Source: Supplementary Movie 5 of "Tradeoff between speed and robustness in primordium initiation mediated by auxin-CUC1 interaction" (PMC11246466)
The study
The authors ask how young Arabidopsis flower buds set the number, position and timing of their sepals, and how the boundary transcription factor CUC1 and the hormone auxin affect each other in this. They live-image dissected inflorescences kept on culture medium, comparing wild type with plants that lack or overexpress CUC1, and with the drmy1 mutant, whose sepals are variable.

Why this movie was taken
It is the cuc1 single mutant (no added treatment) in a set of matching movies, one per genotype. One bud is followed by confocal microscopy. Left panel: DR5::3xVENUS-N7, a nuclear reporter of auxin signaling (cyan, brighter with more signaling). Right panel: the same signal merged with chlorophyll autofluorescence (magenta), which shows the shape of the bud. Time points are 6 h apart; the printed clock runs from -18 h to 60 h, with 0 h the beginning of floral stage 2. Scale bar 25 µm.

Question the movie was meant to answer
In a bud without CUC1, where does auxin signaling appear, and how do its position and strength change over time?

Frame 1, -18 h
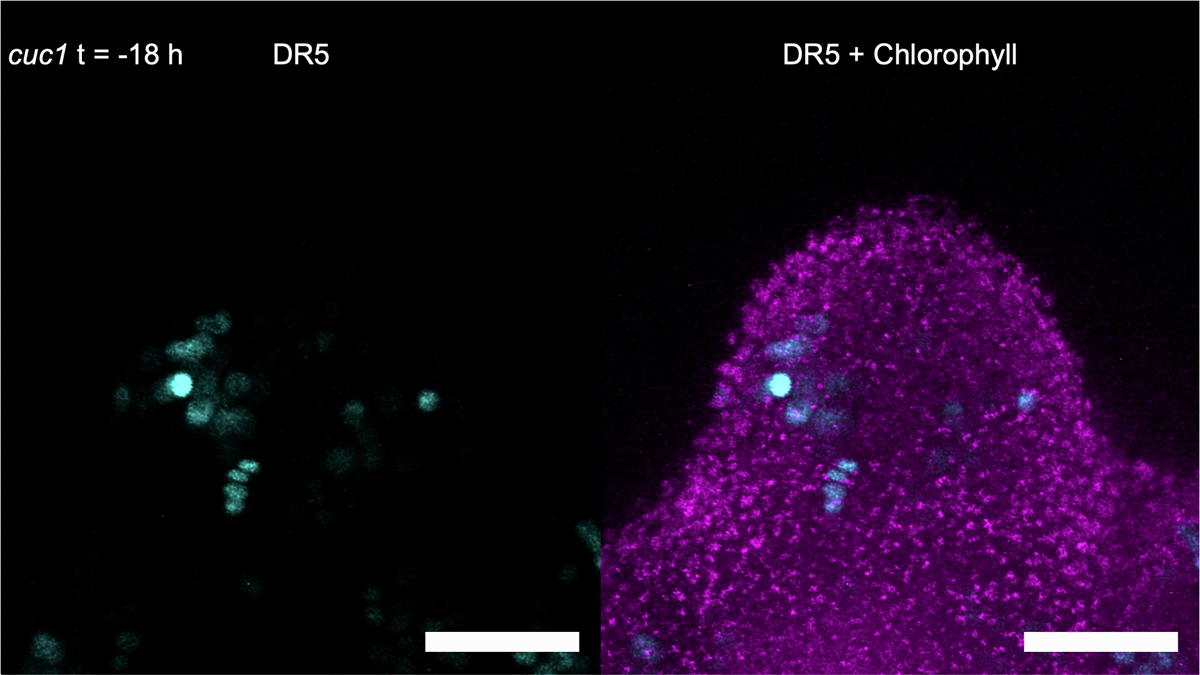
A young *cuc1* floral meristem is still a smooth bulge 18 h before stage 2, with no sepal bulges or boundary crease in its chlorophyll outline, yet its cells already respond unequally to auxin. Several nuclei on one flank carry DR5 signal, one far brighter than its neighbours, while the opposite flank has only one clear nucleus and a few faint ones. The middle and the outer edge, away from the larger tissue that is probably the inflorescence meristem, are almost silent. The flanks are probably the lateral sides. In wild-type stage 1 buds, DR5 also comes in randomly placed patches (PMC12092670), so the imbalance may be ordinary noise. Below the stronger cluster, four closely stacked nuclei are flattened parallel to the bud's base. They may be an early vascular strand, or cells deforming where the boundary will form, as wild-type nuclei do (PMC12092670).

In plants generally, PIN transporters concentrate auxin locally. Auxin triggers degradation of Aux/IAA repressors, freeing ARF factors to activate auxin-responsive genes, and DR5 reports this output rather than auxin itself. Because Venus must be made, mature and decay, its signal lags behind the response.

Wild-type buds normally form four regularly placed sepals. CUC1 is a NAC transcription factor that helps specify organ boundaries, partly redundantly with CUC2. The movie asks whether, without CUC1, this patchy response still resolves into focused maxima at regular positions and times.

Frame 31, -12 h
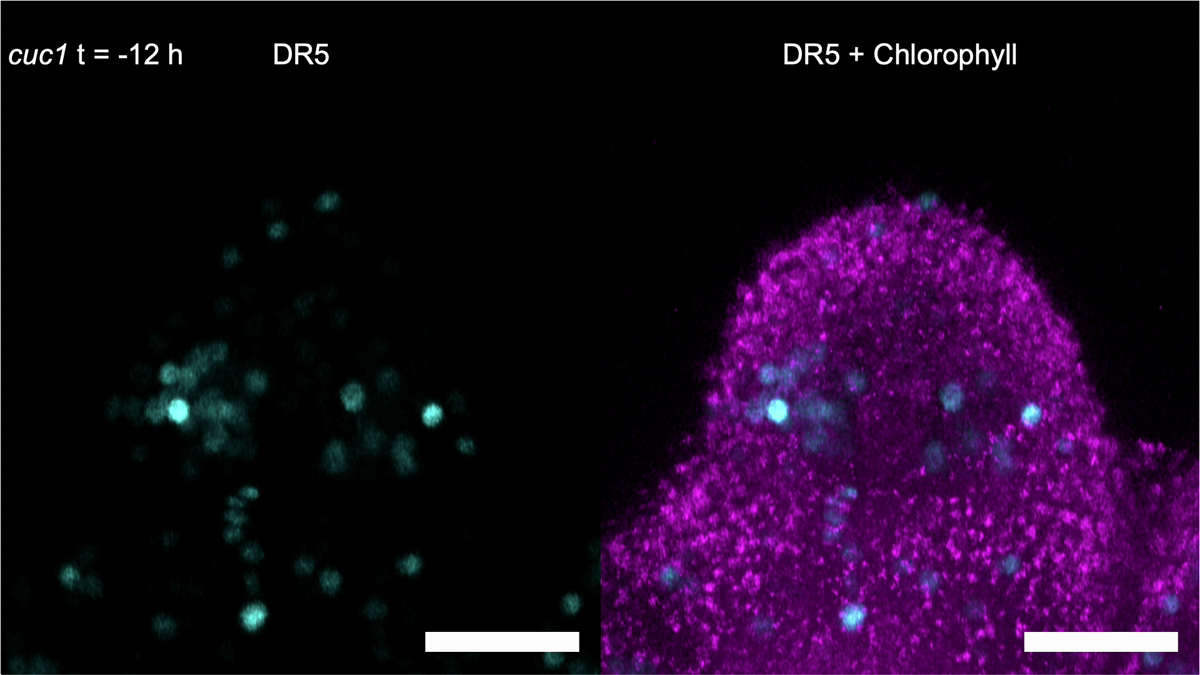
The *cuc1* bud is recruiting auxin response on its second flank. The lone clear nucleus there has brightened, and several neighbours now carry moderate DR5 signal, so the two flanks are less unequal. The first flank still leads, with one dominant nucleus amid a broad haze of weaker ones. Local auxin supply has probably risen on the second side, although changed auxin sensitivity would look the same.

Response is also appearing outside these flanks: three separate nuclei at and just inside the outer edge, previously almost silent, now show DR5, as do scattered cells in the tissue below the bud. The outer edge is where the cryptic bract, a suppressed leaf, lies in wild type, and auxin perception there is strong in young stage 1 buds (PMC12092670), so these may be bract cells rather than sepal precursors.

The stacked file has dimmed while other nuclei brightened, so a uniform gain change cannot explain the pattern. Weaker nuclei now continue the file downward toward a bright one, which suits an early vascular strand, but its upper nuclei remain flattened, so early boundary deformation is also possible.

The bud's outline has barely changed and no sepal bulges are visible. Patterning is thus still ahead of outgrowth.

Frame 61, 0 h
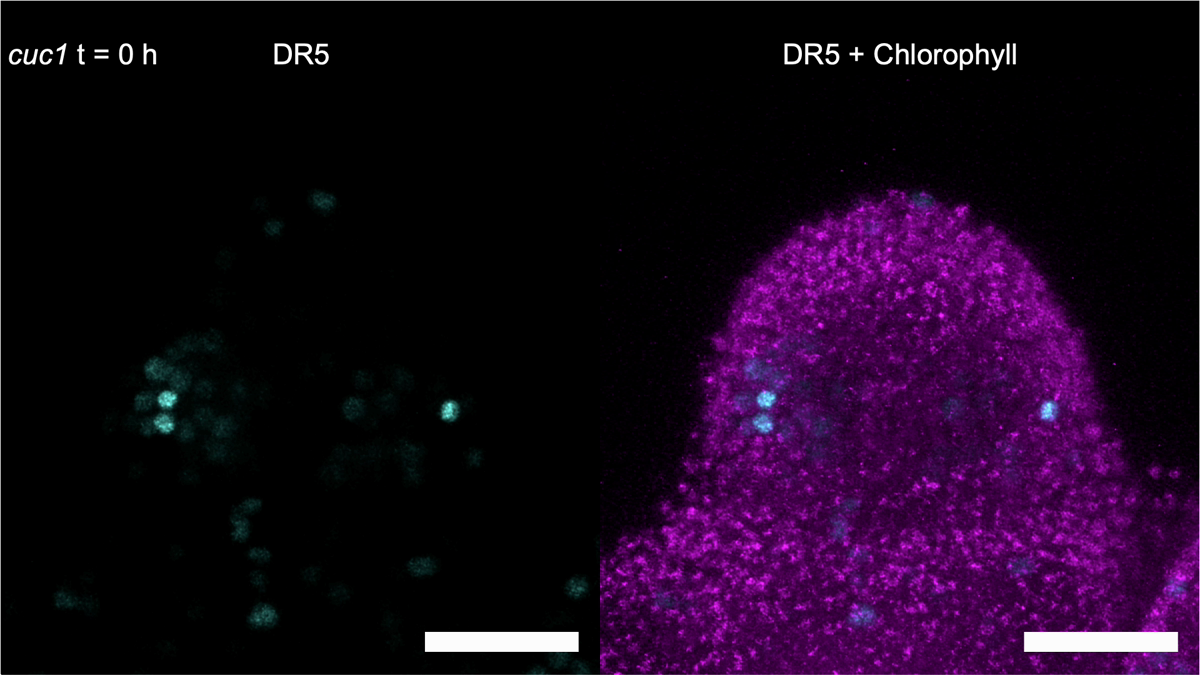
The *cuc1* bud reaches stage 2 with auxin response narrowed to a few cells on two opposite flanks. By -6 h most neighbours of the dominant cell have faded, and by 0 h the cells between the flanks and the file below are dimmer still. The lone outer nucleus on the second flank stays bright, so general dimming alone cannot explain the contrast. These cells may be drawing auxin from their neighbours, but uneven Venus decay or dilution could contribute.

On the first flank, the dominant nucleus is still single at -6 h; at 0 h two smaller, similarly bright nuclei lie in its place, one farther out than the other. The cell has most likely divided along the bud's outer–inner axis, so the second bright nucleus probably inherited Venus rather than newly responding.

The outer-edge signal did not build into a maximum: one of its three nuclei has almost vanished, and the others are weak, which suits a passing response in a suppressed bract. The bud has broadened slightly but shows no sepal bulge.

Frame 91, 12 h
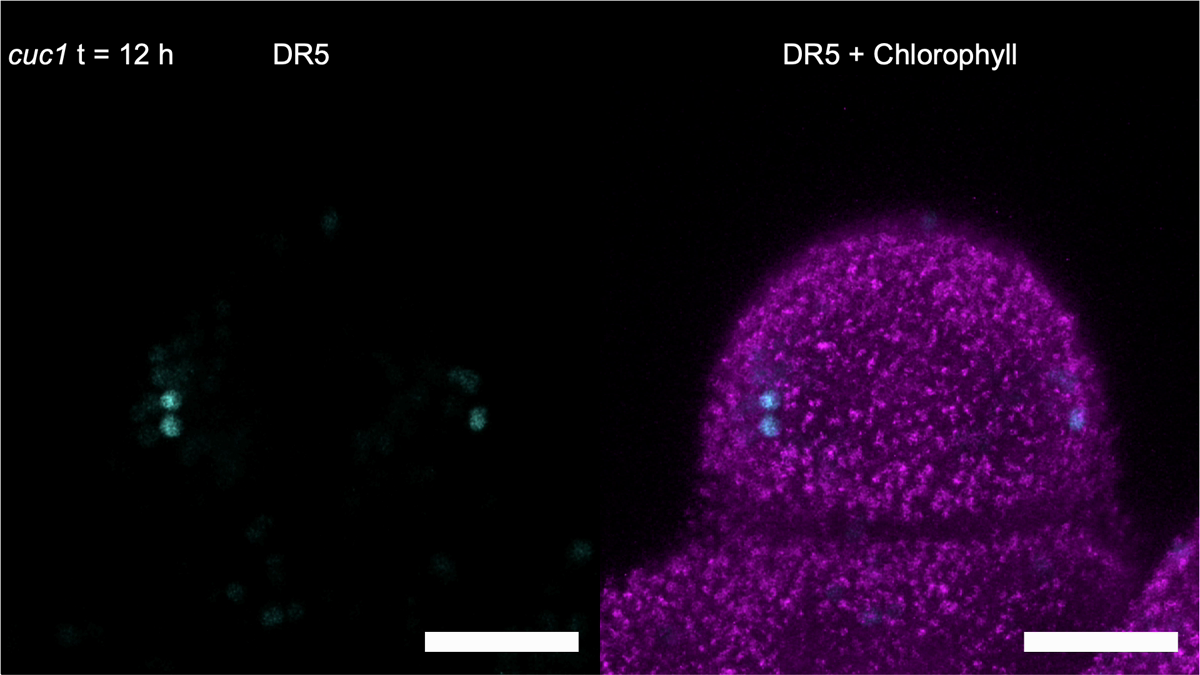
The *cuc1* bud is separating from the tissue below it, although its sepals have not begun to bulge. A shallow arc at its base at 6 h has become a continuous dark crease by 12 h, along the inner side of a rounder bud. The crease fits stage 2, when a flower primordium becomes distinct from the inflorescence meristem. It is probably a fold that hides its cells, although low chlorophyll or a change in tilt may add to it. This boundary therefore forms without CUC1, perhaps supported by CUC2. It crosses the upper end of the fading nuclear file, so the flattening of those nuclei may have been an early sign of the boundary, although a vascular strand running beneath is not excluded.

Auxin response stays concentrated on the two flanks while the weaker cells, outer edge and lower file fade further. The paired daughters remain similarly bright 12 h after they first appeared, which suggests that both still respond, although stable Venus could persist. On the opposite flank, the bright nucleus dims while a cell just outward of it gains DR5 between 6 and 12 h. Response may be spreading or shifting there, unless tilt exposed that cell. No new maximum appears between the flanks.

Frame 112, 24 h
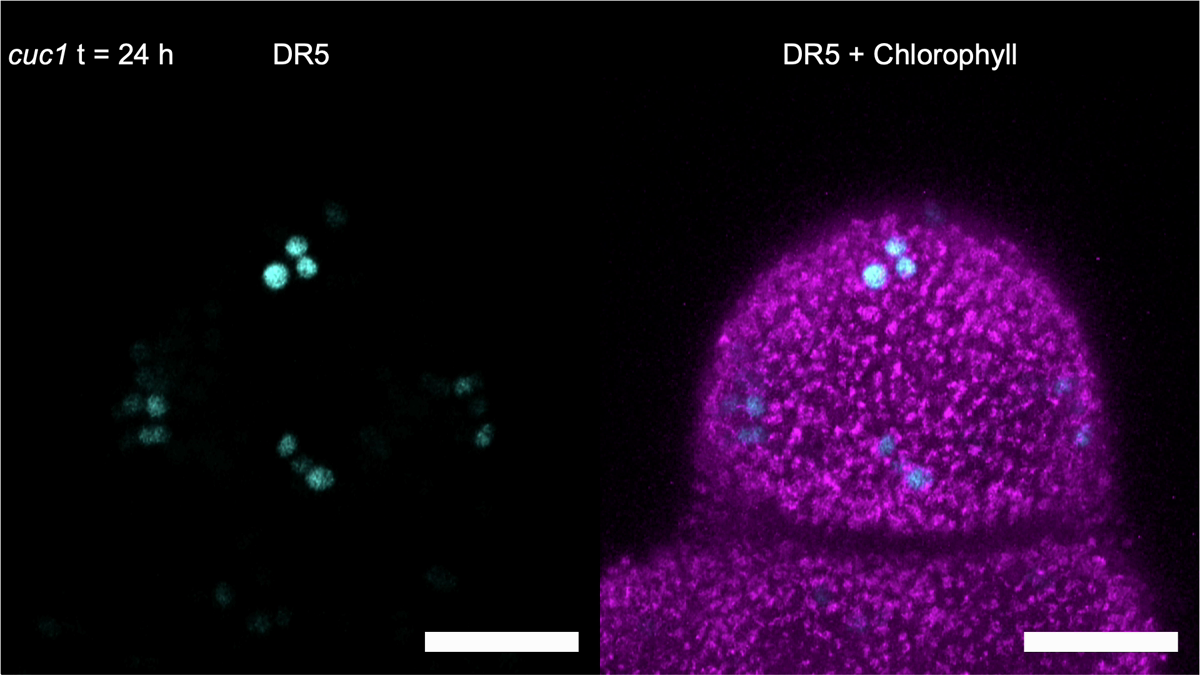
The *cuc1* bud has set up two new foci of auxin response between the lateral flanks, giving four separate sites in a cross, close to the wild-type sepal plan. One cell inside the outer edge switches on DR5 by 18 h with two weak neighbours, and by 24 h all three are the brightest in the bud. They lie inward of the weak nucleus that has marked the edge since before stage 2, so this is a new site and not a revival of that one. By then a smaller group, silent at 18 h, has appeared just inside the basal crease. The tissue across the crease is probably the inflorescence meristem, which makes these the outer and inner sides, so the outer responds first, matching the usual order of sepal initiation. PIN transport probably converges there, though local synthesis could contribute.

The flank signals dim rather than build, so a general gain in brightness cannot explain the new foci. On the first flank, the lower daughter now looks like a side-by-side pair, perhaps after another division. The crease deepens, but no sepal bulges yet. CUC1 is thus not essential for placing four foci in this bud.

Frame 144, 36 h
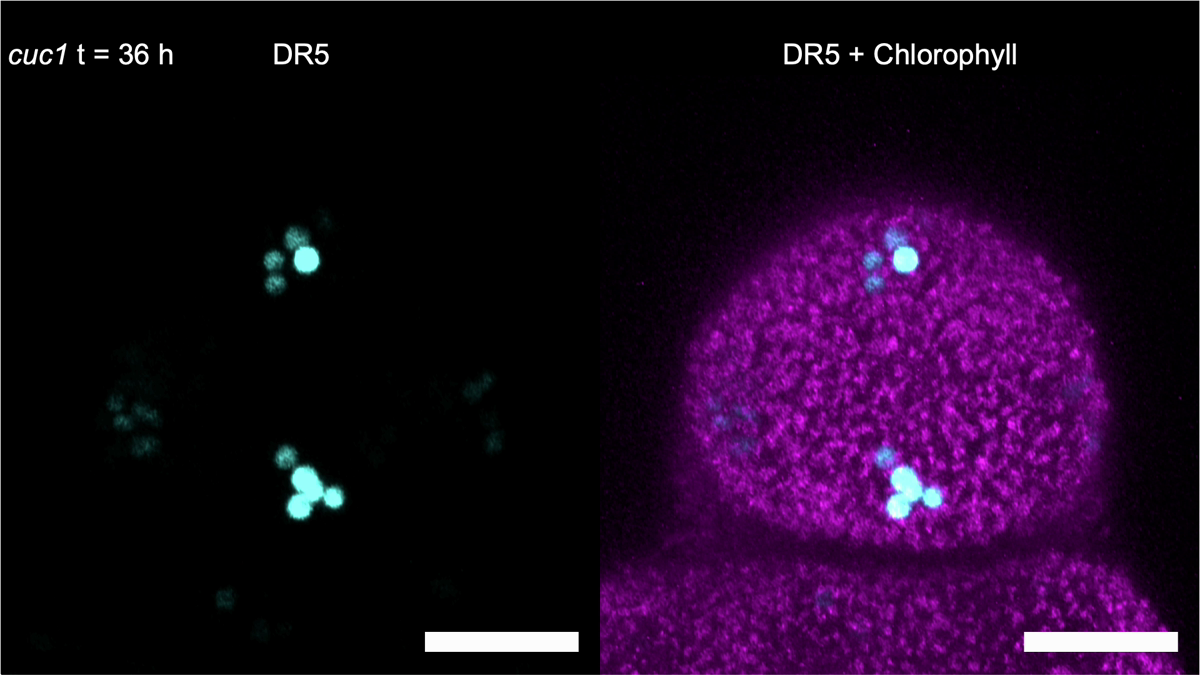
The *cuc1* bud is concentrating auxin response at the two foci between its flanks, and the later, inner focus has overtaken the outer one. Just above the basal crease, nuclei that were weak or moderate at 24 h form a tight, very bright group by 30 h. A dim cell beneath them reaches similar brightness by 36 h, so this focus grows by recruiting a neighbour toward the crease as well as by intensifying. Auxin is probably converging there, although rising sensitivity would look the same.

The outer focus narrows instead. One cell becomes intensely bright, while the largest nucleus is replaced by 30 h by two smaller, dimmer ones, most likely daughters that share its Venus without renewing it strongly.

Both lateral sites keep fading, so the four foci remain in place but are very unequal. The dome has broadened and its rounded base bulges toward the crease, but no distinct sepals stand out; response still precedes visible outgrowth.

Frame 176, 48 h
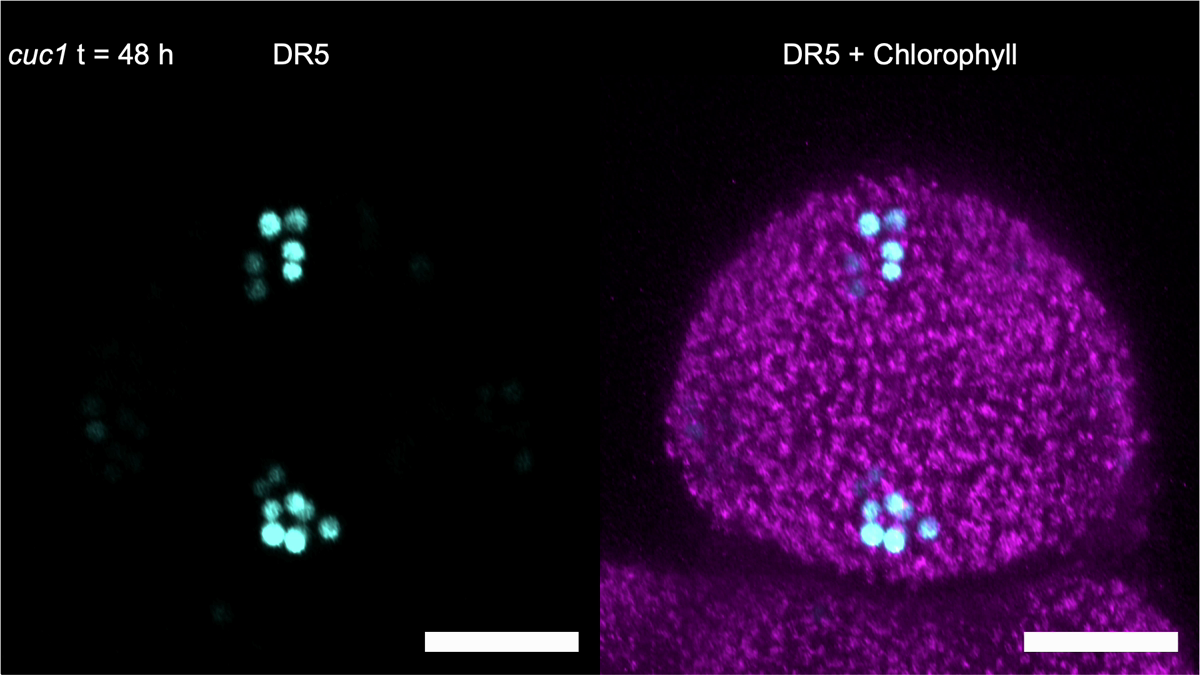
The *cuc1* bud keeps auxin response at the outer and inner foci while their cells divide. At the inner focus, the bright nucleus nearest the crease becomes a diffuse, irregular patch at 42 h, then two bright round nuclei by 48 h. This was probably mitosis: as the nuclear envelope breaks down, Venus escapes into the cytoplasm, then re-enters the daughter nuclei. These daughters now outshine most cells farther up, so the peak sits closer to the crease.

At the outer focus, the moderate nucleus has become two dim ones by 42 h. Both brighten by 48 h, one strongly, which inheritance cannot explain and suggests renewed DR5 output. The brightest cell also appears to divide, leaving a stacked, still bright pair, while two older neighbours fade.

The foci move apart as the bud enlarges, so growth probably separates them. Lateral sites remain faint and no sepal is distinct, though the rounded base presses closer to the crease.

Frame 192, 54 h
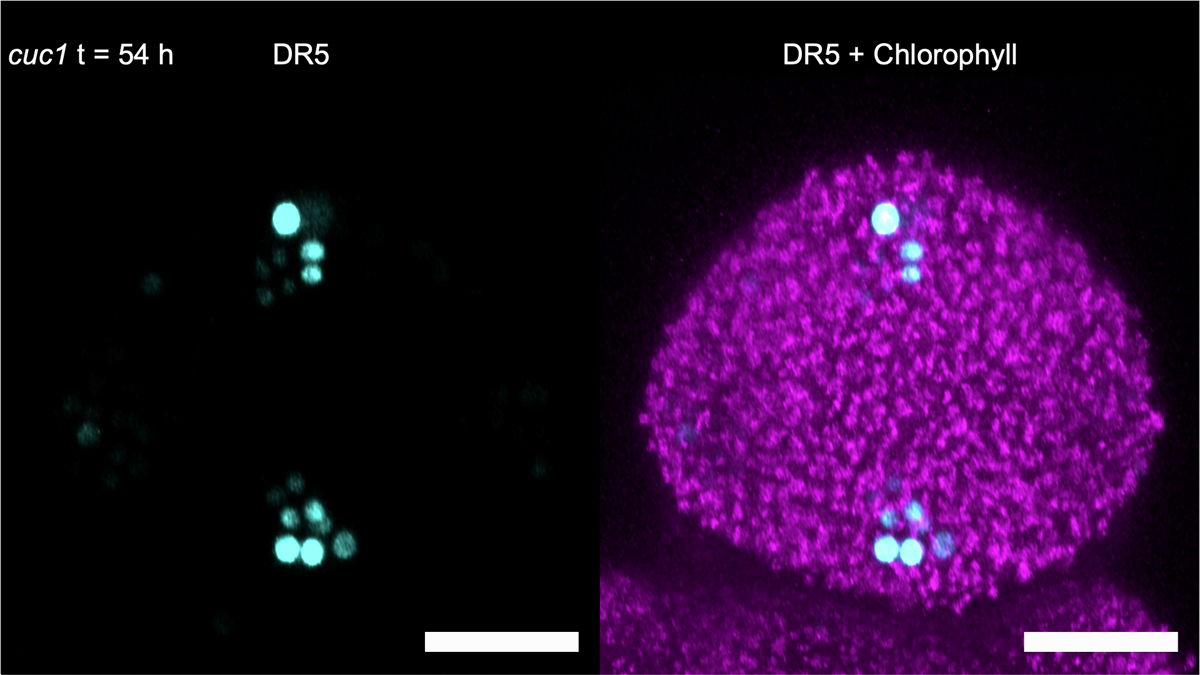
The *cuc1* bud now concentrates auxin response in the outermost cells of its outer and inner foci, where sepals would be expected to grow out. At the outer focus, the nucleus nearest the rim swells and becomes the brightest there. Enlargement could mean it is preparing to divide, while the strong signal suggests continued DR5 output. Its neighbour becomes a dim, diffuse patch, probably Venus released during mitosis as seen earlier. The stacked pair fades somewhat, and the two older weak nuclei are replaced by about four fainter ones, consistent with division and dilution. At the inner focus, the two daughters nearest the crease stay very bright while the cells above and beside them weaken.

Lateral response remains faint, so the four sites are still unequal. The bud has widened and its rounded base covers more of the crease. Its outline is also more angular, with blunt corners near the four sites. This may be the first sepal outgrowth, although tilt could contribute and no separate sepal is clear.

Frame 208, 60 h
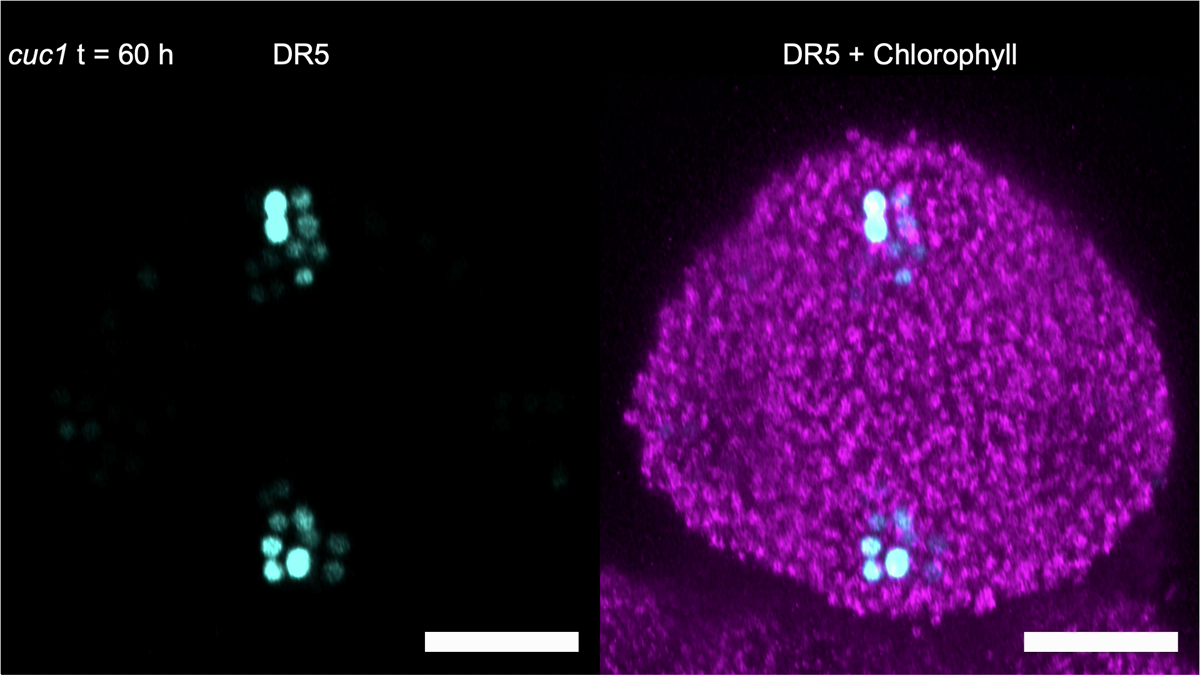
The *cuc1* bud ends the movie with its outer and inner auxin-response foci growing by cell division. At the outer focus, the swollen nucleus has become two touching, intensely bright ones stacked toward the rim. Because both stay as bright as the parent looked, the daughters probably still respond strongly, although saturation could hide some dilution. The diffuse neighbour has resolved into two dim nuclei, supporting the earlier mitosis reading, and the upper cell of the older pair now appears as two faint nuclei side by side.

At the inner focus, one bright cell has likewise given a stacked, dimmer pair, while its partner enlarges, perhaps before its own division. Lateral response remains very weak; the clearest nucleus there is now apparently two.

The bud is wider and more diamond-shaped, with flatter sides between the four sites. This strengthens the case for early sepal outgrowth, though no separate sepal is visible. In this bud, losing CUC1 does not prevent a four-site auxin pattern: the lateral sites respond first and fade, then outer and inner foci dominate.

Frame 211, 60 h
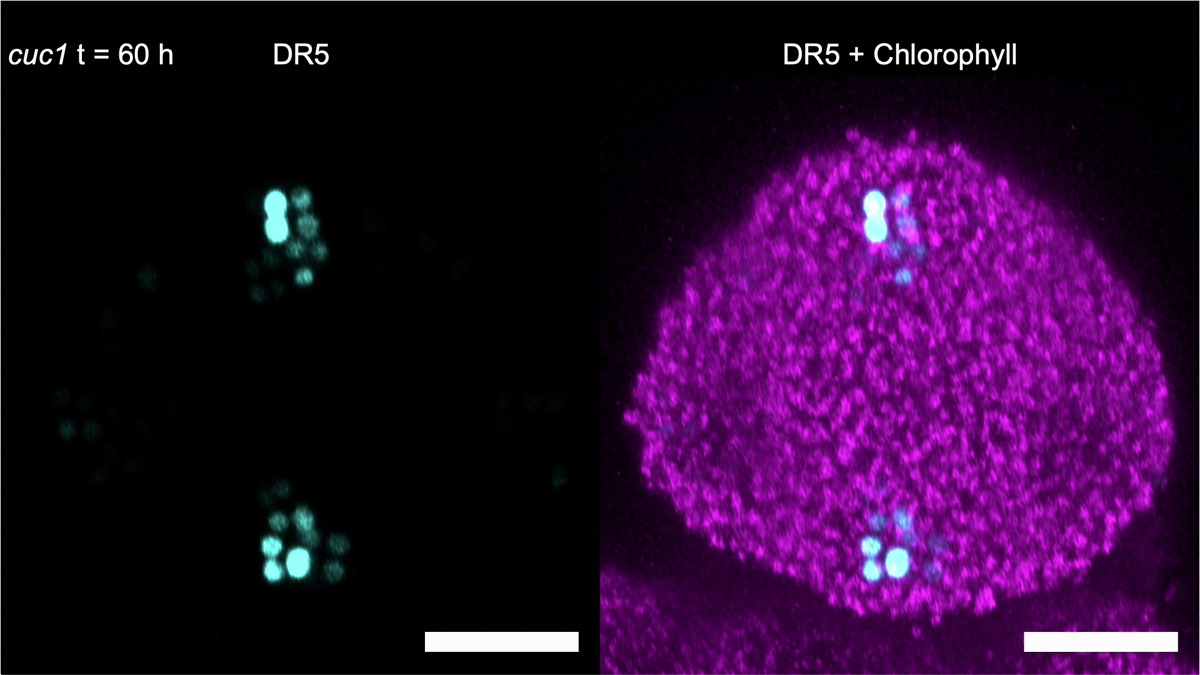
The *cuc1* bud shows no change here: the clock still reads 60 h, and every DR5 nucleus and the chlorophyll outline match the previous frame. This is the last time point held on screen, so no biological time has passed, and the unchanged pattern is not evidence that auxin response has stabilised.

The movie therefore leaves the bud with strong response confined to a few cells at the outer and inner foci, only traces at the lateral sites, and no separate sepal. Whether the enlarged inner nucleus goes on to divide, and whether all four sites grow out as sepals, remains unseen. One bud also cannot show how reliably *cuc1* plants place these foci, or whether their timing or strength differs from wild type. That needs the matching movies and more buds.

